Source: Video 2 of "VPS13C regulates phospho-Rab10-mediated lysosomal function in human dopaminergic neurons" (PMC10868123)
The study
The authors lower the level of VPS13C, a protein whose gene is mutated in some early-onset Parkinson's disease, in dopaminergic neurons grown from human induced pluripotent stem cells, and use live confocal imaging and biochemistry to study lysosomes.

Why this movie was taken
It is the knockdown example for the lysosomal motility measurements; Video 1 is the matching control. Neurons received lentiviral shRNA against VPS13C at day 56 of differentiation and were imaged at day 70. They also express LAMP1-mGFP (green), which marks the membrane of late endosomes/lysosomes; the authors call all LAMP1-positive vesicles lysosomes. There is one panel, labelled "VPS13C Knockdown", with no other marker and no printed clock. Imaging was on a spinning disk confocal with a 100x objective at 37°C. The methods give one frame every 2 s for 3 min in general; this file has only 24 frames, so its exact interval and real duration are unsure. Playback 25 frames/s. Scale bar 10 µm.

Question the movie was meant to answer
How do lysosomes look, where are they, and how much does each move over time in a neuron with reduced VPS13C?

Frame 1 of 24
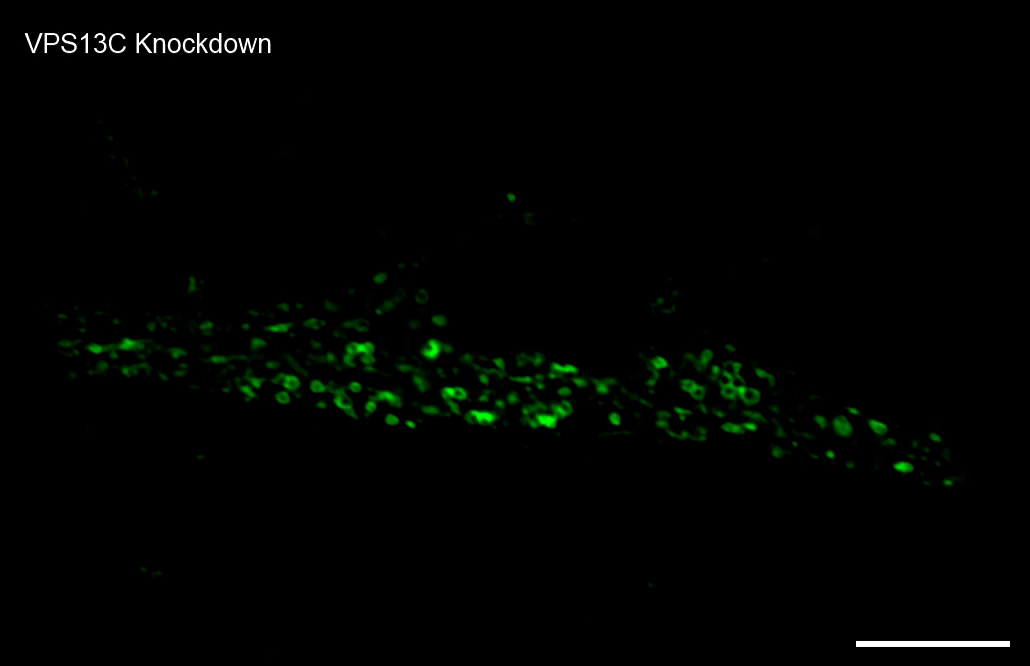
The neuron's degradative system is on view here: late endosomes and lysosomes, outlined by LAMP1-mGFP in their limiting membrane. Normally these organelles receive endocytic and autophagic cargo, digest it with acid hydrolases, and travel on microtubules, with kinesins driving them outward and dynein, recruited partly through Rab7, carrying them back toward the soma. VPS13C is known from other work as a bridge-like lipid transfer protein that can join the ER to Rab7-positive late endosomes/lysosomes, and that is recruited to damaged lysosomes (PMC9170524, PMC12081312). Lowering it could therefore alter lysosomal membrane lipids, tethering to the ER, or motor recruitment, and the movie tests how far each vesicle then moves.

At the start, a dense lysosome band roughly 60 µm long passes beside a domed zone about 14 µm wide that is almost free of LAMP1 and rimmed by sparse vesicles. The dome is probably the nucleus, so the band would be the cytoplasm of a soma with a process at each end; one end stops along a straight edge, so the image was probably cropped there. Many vesicles are rings about 1 µm across, LAMP1 membrane around an unlabelled lumen; some press into clusters too tight to tell docking from overlap. Smaller, elongated profiles align with the long axis, consistent with microtubule tracks. A few faint vesicles lie well away, perhaps in thin neurites. One frame cannot reveal motility, and enlargement due to knockdown needs the control.

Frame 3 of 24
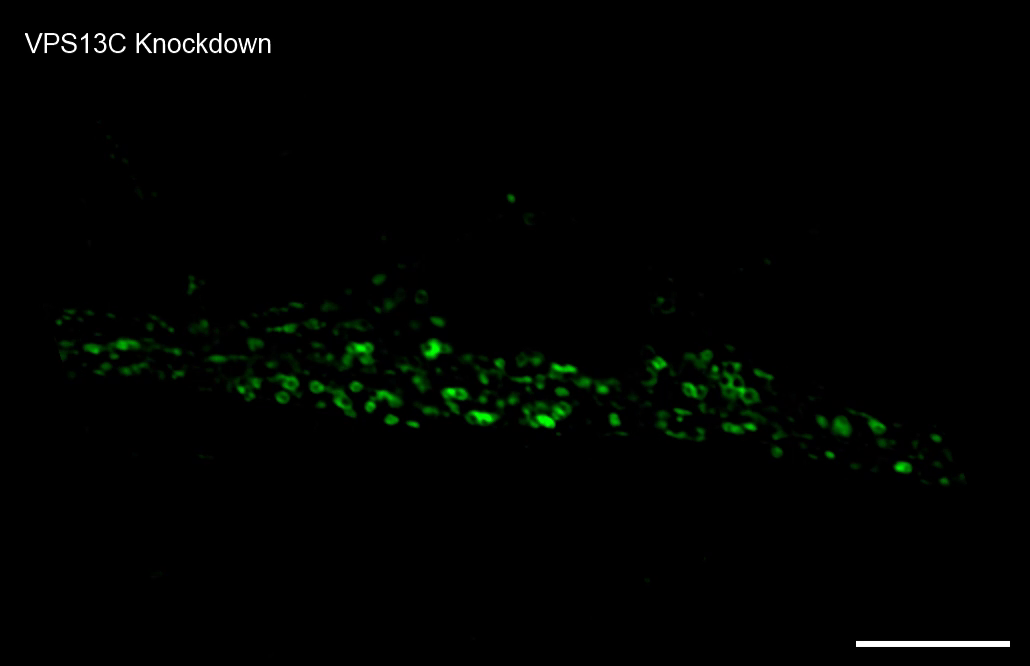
The lysosome population is splitting by mobility: most large vesicles hold station while smaller ones shift around them. The ring-shaped lysosomes and tight clusters in the middle of the cell keep nearly the same positions and neighbours over two frame steps, so any displacement is well under their own diameter. They may be tethered, hemmed in by crowding, or held by opposing kinesin and dynein; these frames cannot separate those causes.

Along the upper margin at one end of the cell, small LAMP1 profiles have rearranged into short rows parallel to the long axis, as expected for carriers on microtubules, although movement into the focal plane could contribute. Their identities cannot be followed between frames, so direction is unresolved. Near the tapered opposite end, a thin curved LAMP1 strand now reaches a bright vesicle, possibly a lysosomal tubule or a small carrier passing by. Whether this much immobility reflects VPS13C loss requires the control.

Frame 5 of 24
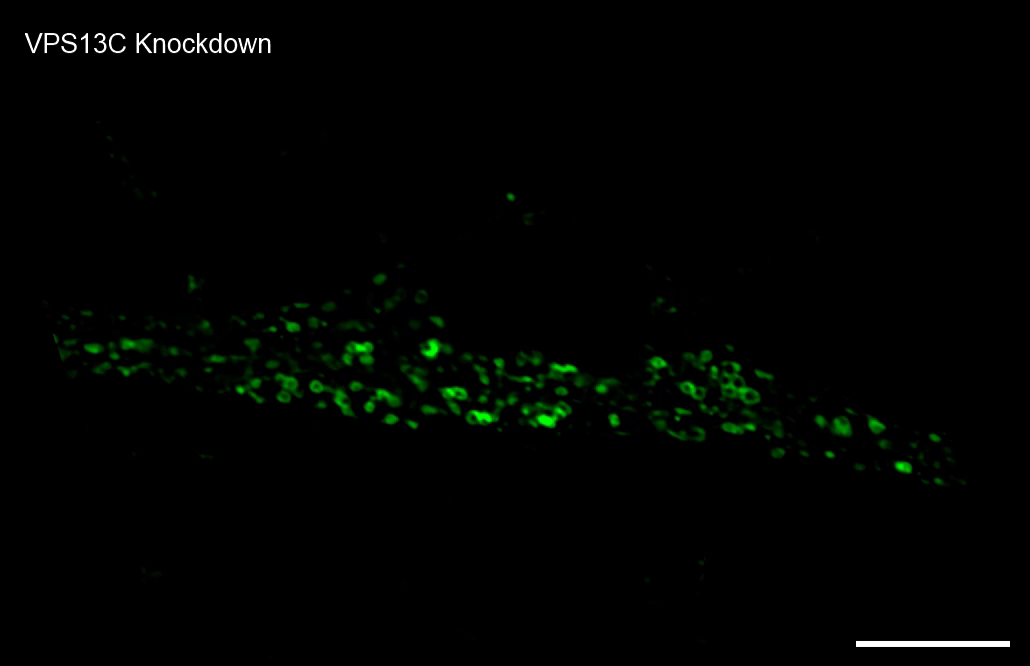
Short-lived remodelling and repositioning affect the small and elongated LAMP1 compartments, while the large lysosomes stay confined. Near the upper margin of the broad region, a profile stretched along the cell axis becomes a rounded vesicle with a smaller spot beside it, and this arrangement lasts through the current frame, when a short stub also projects from the vesicle. A lysosome may have drawn in or shed a tubule, or two carriers that overlapped may have separated; LAMP1 alone cannot show fission.

Toward the tapered end, two small vesicles creep in opposite directions along the cell, each about 0.3 µm: one toward the end of the process, the other away from it. Opposed movement rules out drift and suggests that motors can still carry small lysosomes both ways. The thin strand at the bright vesicle has shortened to almost nothing while that vesicle stays put, as a retracting tubule or a departing carrier would do. The short rows at the opposite end have broken into differently spaced spots, so they were passing alignments of vesicles.

The large rings and their packed cluster keep their neighbours, jiggling by less than a diameter. Their confinement therefore persists, but its cause and its link to VPS13C loss remain open.

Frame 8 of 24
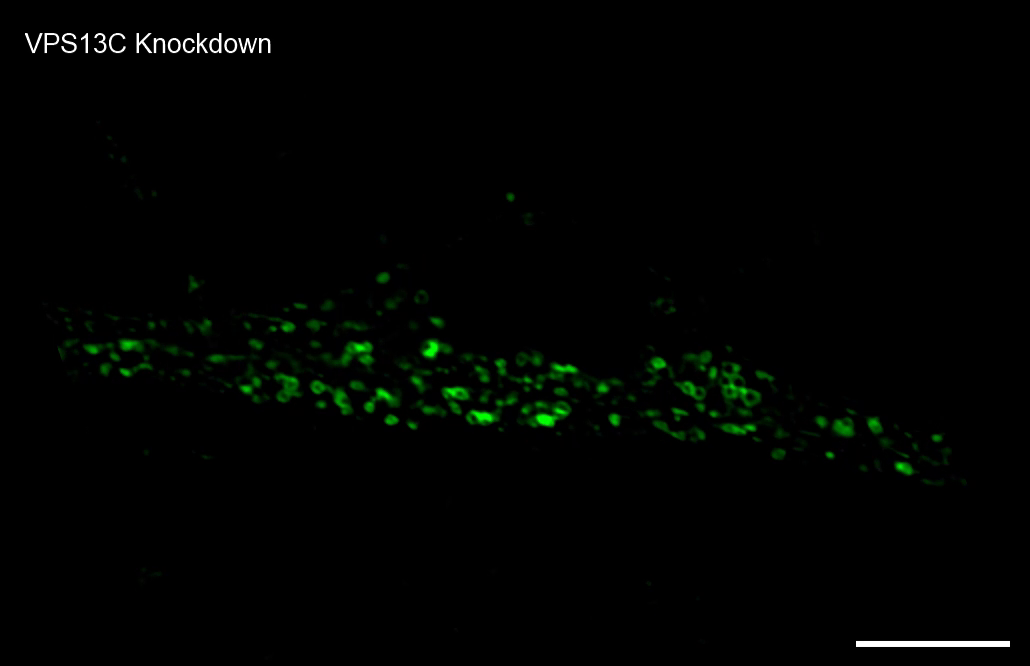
One lysosome now draws out a thin membrane extension along the cell axis while the large lysosomes stay confined. At the upper margin of the broad region, the rounded vesicle with a smaller spot beside it moves only a few tenths of a micrometre, but the stub on it lengthens frame by frame into a strand. By the current frame about 1 µm is continuous with the vesicle, and fainter beads carry the line to roughly 2 µm, parallel to the axis. Stepwise growth from one point fits a tubule pulled out by a microtubule motor: in COS-7 cells, tubules emerge from stationary lysosomes and need microtubules (PMC10203878). The outer beads could still be small carriers on the same track, and LAMP1 cannot prove membrane continuity.

Near the tapered tip, small spots give way to short streaks, perhaps blurred by motion during exposure, and the small vesicle creeping toward the tip gains another 0.3 µm.

The packed rings keep the same neighbours throughout, and isolated vesicles beside the domed zone shift by 0.2 µm or less. Crowding therefore cannot explain all of the immobility; weak motor engagement or tethering may contribute. Its dependence on VPS13C still needs the control.

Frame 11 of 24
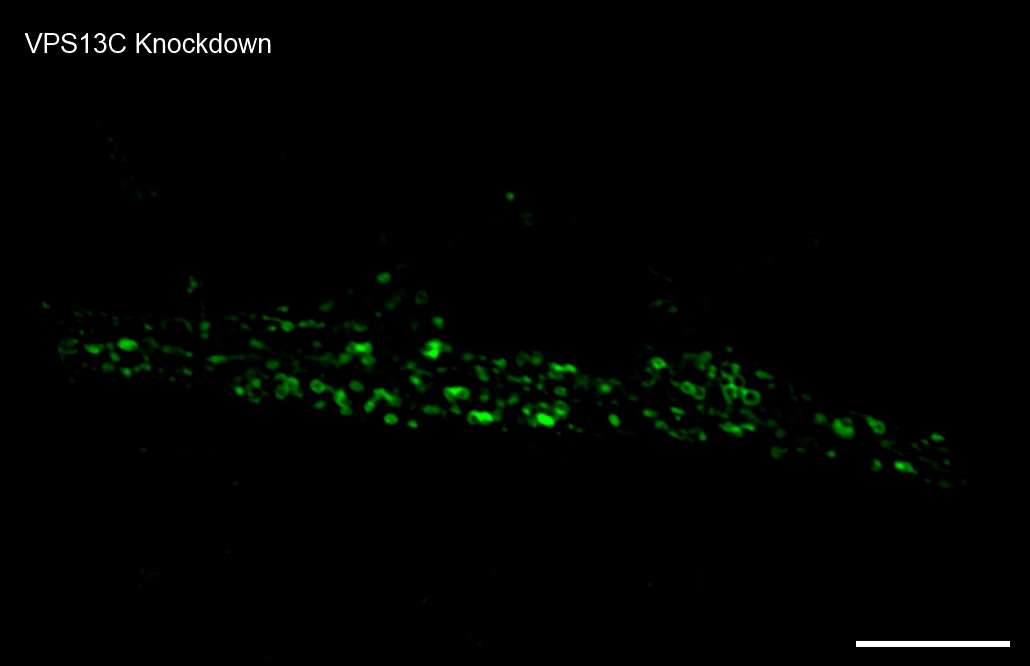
Small LAMP1 carriers and membrane extensions stay active while the large lysosomes hold their places, so the neuron's transport machinery still works locally. At the upper margin, the faint outer beads of the strand are lost, but about 1 to 1.5 µm stays joined to the vesicle and brightens. A tubule that persists at one attachment point explains this better than carriers passing by. On the vesicle's opposite side, a neighbouring compartment stretches within two frames into a beaded row 1.5 to 2 µm long that reaches almost to the vesicle, probably another lysosome being drawn out along the same axis.

Near the tapered tip, the small vesicle that had been creeping along the process covers about 0.4 µm in one interval and then halts. A brighter spot appears beside it, one interval after a bulge shows on the facing side of the bright stationary vesicle, so it may have separated from that lysosome; arrival from another plane is also possible. Faint LAMP1 spots now line up across the cell axis toward a vesicle outside the main margin, perhaps in a crossing neurite.

In the broad region, one cluster loosens into a ring of vesicles around a dark gap, a submicron shuffle without dispersal. Most large rings keep their neighbours, so they are loosely confined rather than rigidly fixed.

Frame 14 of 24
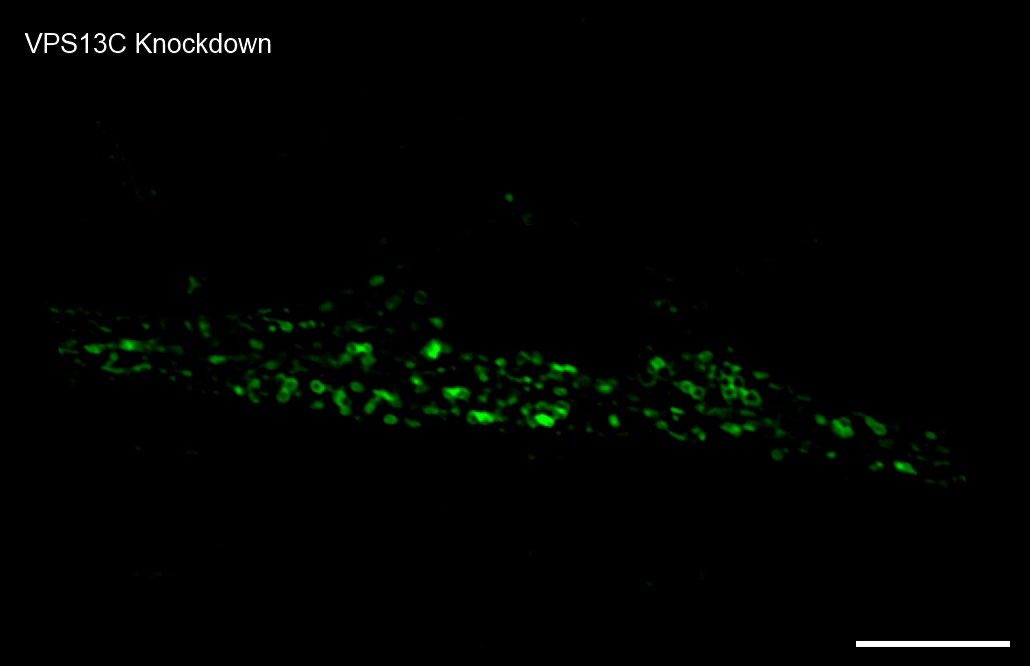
A larger lysosome now makes a clear move of its own, showing that confinement in this neuron is not absolute. A vesicle just outside the upper margin, beside the domed zone, slides about 0.5 µm over two frame steps, then stops, while the ring-shaped lysosome beside it barely shifts. Because its neighbours do not follow, cell drift cannot explain this. A brief motor pull ending in a pause, or a shift of its local tether, is more likely.

The stationary upper-margin vesicle keeps its curved strand, a little over 1 µm long, in every frame of this interval, which strengthens the case for a membrane tubule. On its other side, the beaded row thins into separate spots, so that extension was less stable: it may have broken, drawn back or moved off. The spots aligned across the cell have dispersed, weakening the idea of a crossing neurite. Near the broad region's far end, separate spots become a thin strand along the axis, by tubulation or alignment on a track.

The packed rings and the cluster around its gap hold position, so confinement still dominates among the large lysosomes.

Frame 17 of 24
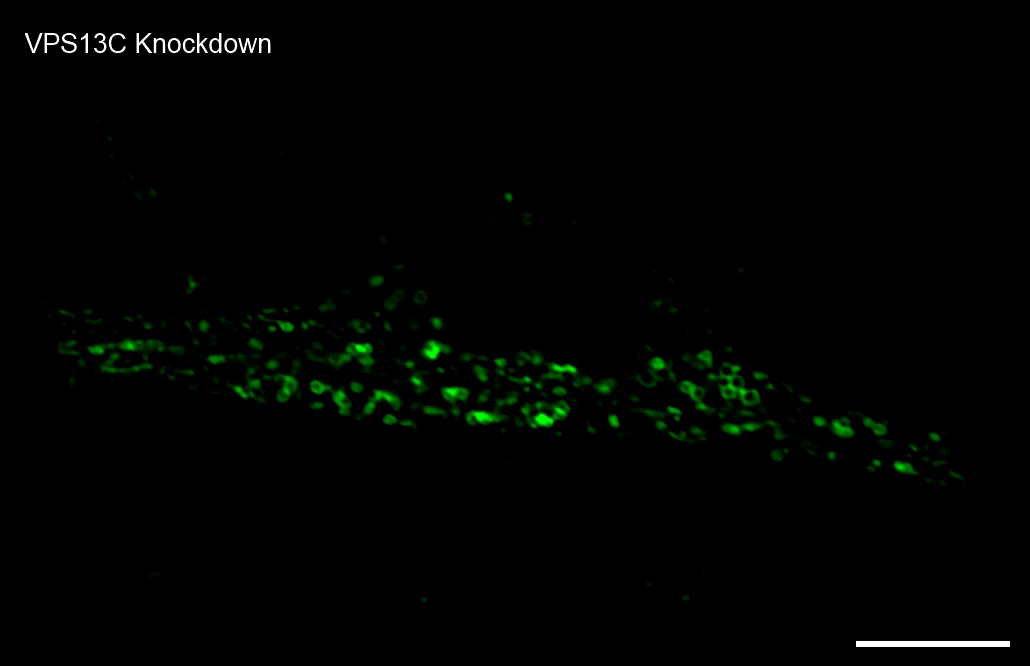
Small LAMP1 carriers and thin membrane extensions keep changing shape while the large lysosomes go on holding their places. Below the packed rings, a short profile stretches along the cell axis into a streak roughly 1.5 to 2 µm long. Beside it, a curved strand ending at a vesicle gives way to separate, shorter profiles. These may be tubules extending and breaking or retracting, or carriers passing each other on parallel microtubules; LAMP1 alone cannot tell.

At the upper margin, the curved strand stays rooted on the stationary vesicle throughout. Its outer end briefly meets a neighbouring profile, giving a hooked outline, and then separates from it. A fixed base with a mobile end is what a lysosomal tubule probing along a track would show, and the brief meeting could be contact or simple overlap.

The vesicle that slid about 0.5 µm earlier has stayed near its new position, so that movement was a brief step rather than the start of a long run. The packed rings and the cluster around its gap keep their neighbours. Two faint spots newly seen well outside the cell could be carriers in thin neurites, but a single frame cannot establish transport.

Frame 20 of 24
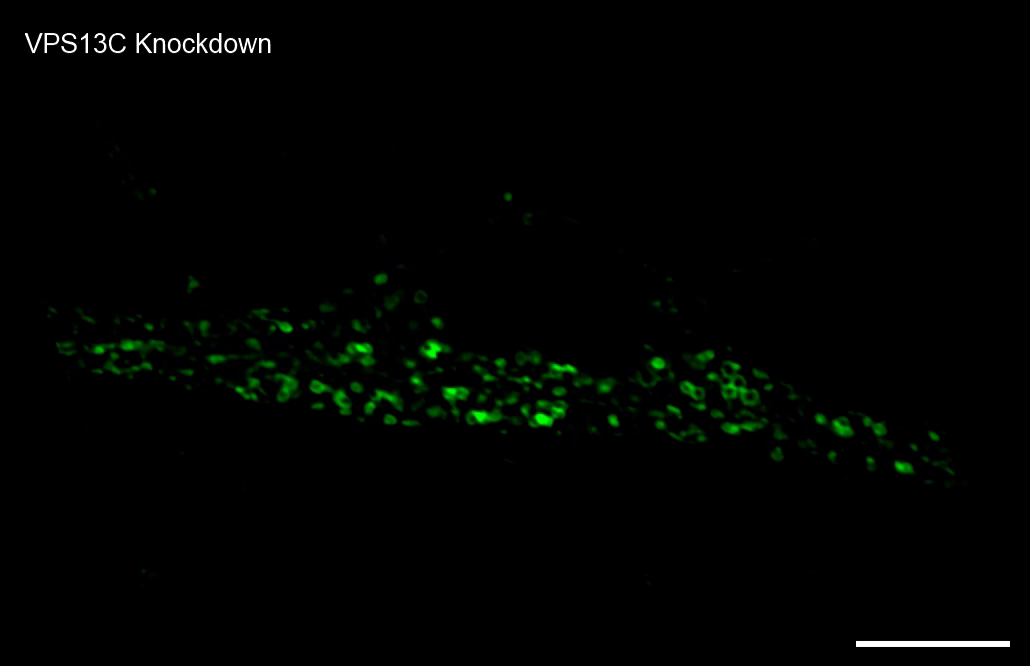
Larger lysosomes in this neuron can move in brief steps separated by pauses. The vesicle just outside the upper margin, the one that slid earlier, holds still at first, jumps about 0.2 µm back toward its earlier position in one frame interval, then stops again. The ring-shaped lysosome beside it ends where it began, so cell drift is not the cause. Short motor pulls checked by a tether or an opposing motor would probably produce such reversing steps, although a local shift of the cytoskeleton could too.

The strand on the stationary upper-margin vesicle persists, and its outer part again meets the neighbouring profile to form a hook. Repeated contact at the end of a strand with a constant base fits a tubule better than passing carriers. At the lower margin, a vesicle and a short profile beside it touch, then part, by fission or simple separation.

The packed rings shuffle slightly but keep their neighbours. Both faint spots far outside the cell have vanished, one after a small shift, so they may have moved away or left focus; transport in neurites there remains unproven.

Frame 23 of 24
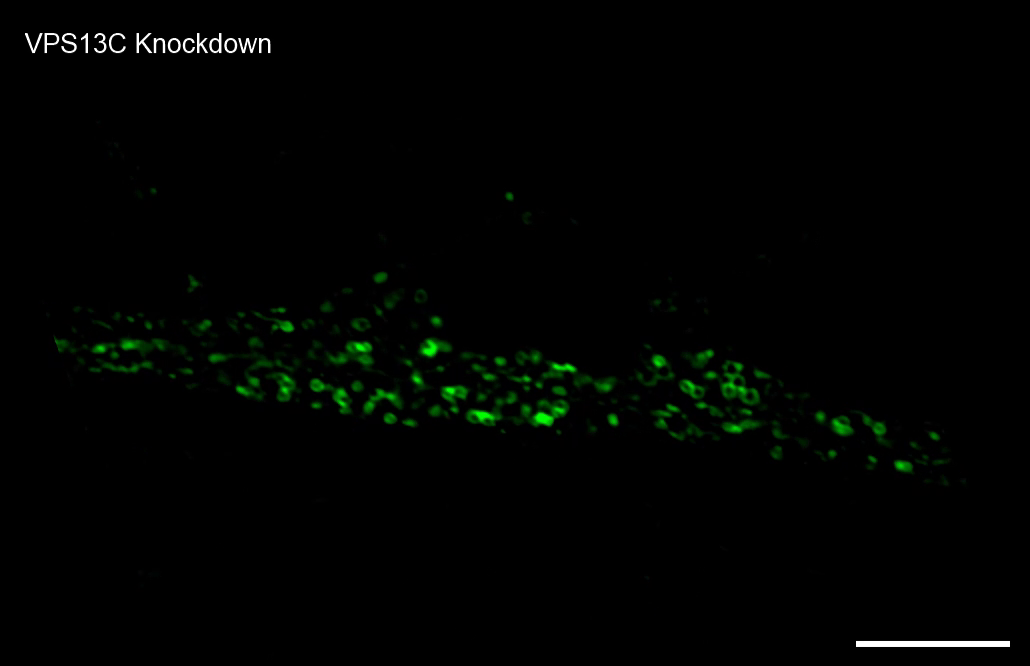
The stationary vesicle at the upper margin continues to look like a lysosome with a membrane tubule. A thin, gently curved LAMP1 strand about 1 to 2 µm long stays joined to it through every frame of this interval, while the vesicle barely moves and tapers toward the strand. Carriers in single file would be expected to change spacing or leave. The tubule could be drawn out by a motor on a microtubule, as in other cells, and might serve to recycle membrane, but LAMP1 does not prove continuity.

Just toward the middle of the cell, a split profile becomes a clear ring and stays so, by rounding up or a small shift in focus. At the tapered tip, an oblique strand gives way to short parallel streaks, so small carriers there are still moving.

The packed rings keep their neighbours, and the vesicle that stepped earlier makes only small back-and-forth shifts. Confinement of large lysosomes alongside mobile small compartments has thus lasted almost the whole movie; whether VPS13C loss changes that balance needs the control.

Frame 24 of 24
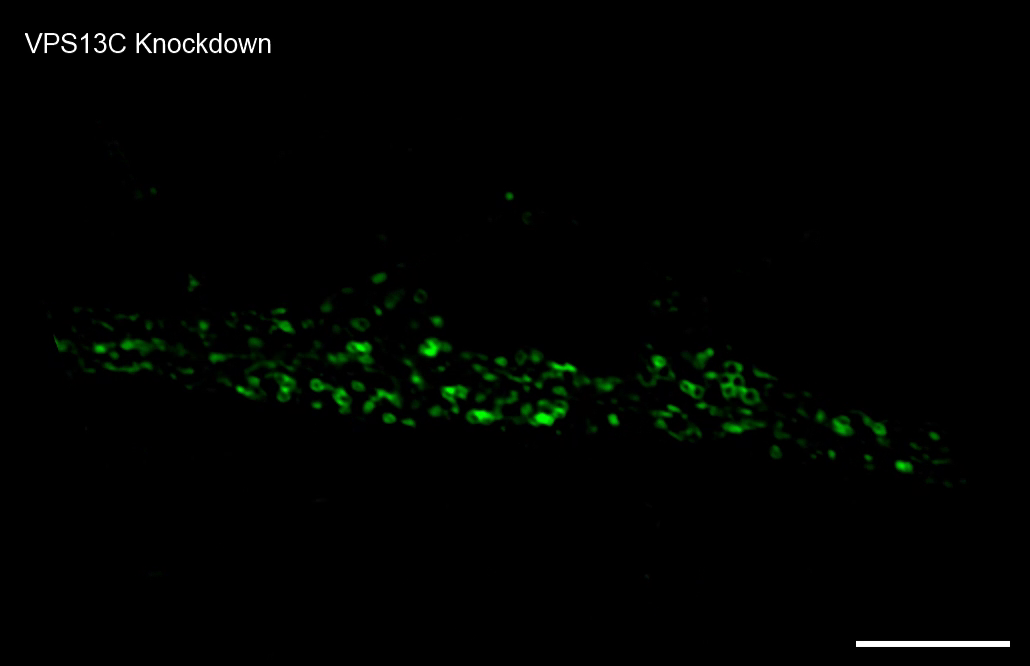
The tubule-like strand on the upper-margin lysosome, which had stayed attached since early in the movie, finally collapses. Within one frame interval it shrinks to a short, faint stub, and the vesicle, barely displaced, becomes more oblong and still tapers toward the side where the strand lay. That taper suits a tubule whose membrane is drawn back into the lysosome, as when a motor lets go and membrane tension takes over. Scission is also possible, because faint spots remain near the strand's former course and could be fragments, although they could equally be separate carriers. A similar thin strand trailing from a vesicle deeper in the cell also looks shorter and fainter, while the curved one beside it persists.

The packed rings keep their neighbours to the last frame. In this VPS13C-depleted neuron, large lysosomes are therefore mostly confined, with rare submicron steps, while small or tubular LAMP1 compartments remain dynamic. Microtubule tracks and motors probably still work, at least locally. Whether reduced VPS13C slows, enlarges or repositions lysosomes must come from the control and tracking of many cells.

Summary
Late endosomes and lysosomes digest cargo and travel on microtubules under kinesin and dynein. VPS13C, known to transfer lipid between the ER and these organelles, is reduced here. Real time is uncertain: 24 frames would span 46 s if taken every 2 s.

The large LAMP1 rings, about 1 µm across, stay confined. The packed group keeps its neighbours from frame 1 to 24, shuffling by less than a diameter. Smaller compartments stay dynamic. One small vesicle creeps about 1.3 µm toward the tapered end over frames 1–9 and halts; another moves about 0.5 µm the opposite way over frames 1–5. A vesicle beside the upper margin shuttles: about 0.4 µm one way (frames 6–10), 0.5 µm back (11–13), 0.2 µm forward again (18–19), ending where it began. A stationary upper-margin vesicle carries a strand, probably a tubule, in every frame from 5 to 23, then collapses it to a stub in frame 24. Motors and tracks therefore probably still work locally.

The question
The movie answers this for one cell. Lysosomes look like rings, filled spots, thin strands and clusters, packed in a band beside a probable nucleus, with few elsewhere. Most large ones barely move; rare steps are submicron and followed by pauses. Most small compartments cannot be followed between frames, so their speeds and run lengths are unresolved, and speeds also need the true interval.

The matching control, Video 1, has the same layout but far livelier lysosomes. The pattern of LAMP1 signal after one frame correlates with the first at about 0.82 in the control and 0.96 here; after 20 frames, at about 0.25 and 0.74. Lysosomes in this knockdown cell thus hold their places much longer, if both files share one frame interval. That agrees with reduced motility, but one cell each cannot show that VPS13C loss is the cause, and I did not establish any difference in lysosome size. That needs tracking of many cells and rescue.

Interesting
1. The band borders a domed, nearly LAMP1-free area about 14 µm wide, its far side traced by a faint arc of vesicles. The control cell shows the same arrangement, with carriers along the arc. It is probably the nucleus within a thin rim of cytoplasm, making some "outside" vesicles perinuclear. Fairly high confidence. Test with nuclear and plasma membrane dyes.

2. A tubule-like strand stays on a nearly immobile lysosome for 19 frames, then collapses within one interval. In COS-7 cells, motor-driven tubules leave stationary lysosomes and are linked to cholesterol transport (PMC10203878). Here it may recycle membrane, and altered lipid supply might affect its stability. Fairly high confidence in a tubule, low in any VPS13C link. Test with super-resolution imaging, microtubule labelling, and tubule lifetimes in control and rescued neurons.

3. Packed rings keep their neighbours, yet isolated vesicles also move little. Tethering to the ER or to each other, or balanced motors, could hold them. In other neurons, disrupting ER tubules leaves enlarged, less motile lysosomes in the soma, mainly through impaired fission (PMC8302662), so altered ER contact could act through fission as well as tethering. High confidence in confinement, low in cause. Test with an ER marker, contact-site reporters, and acute microtubule or motor inhibition.

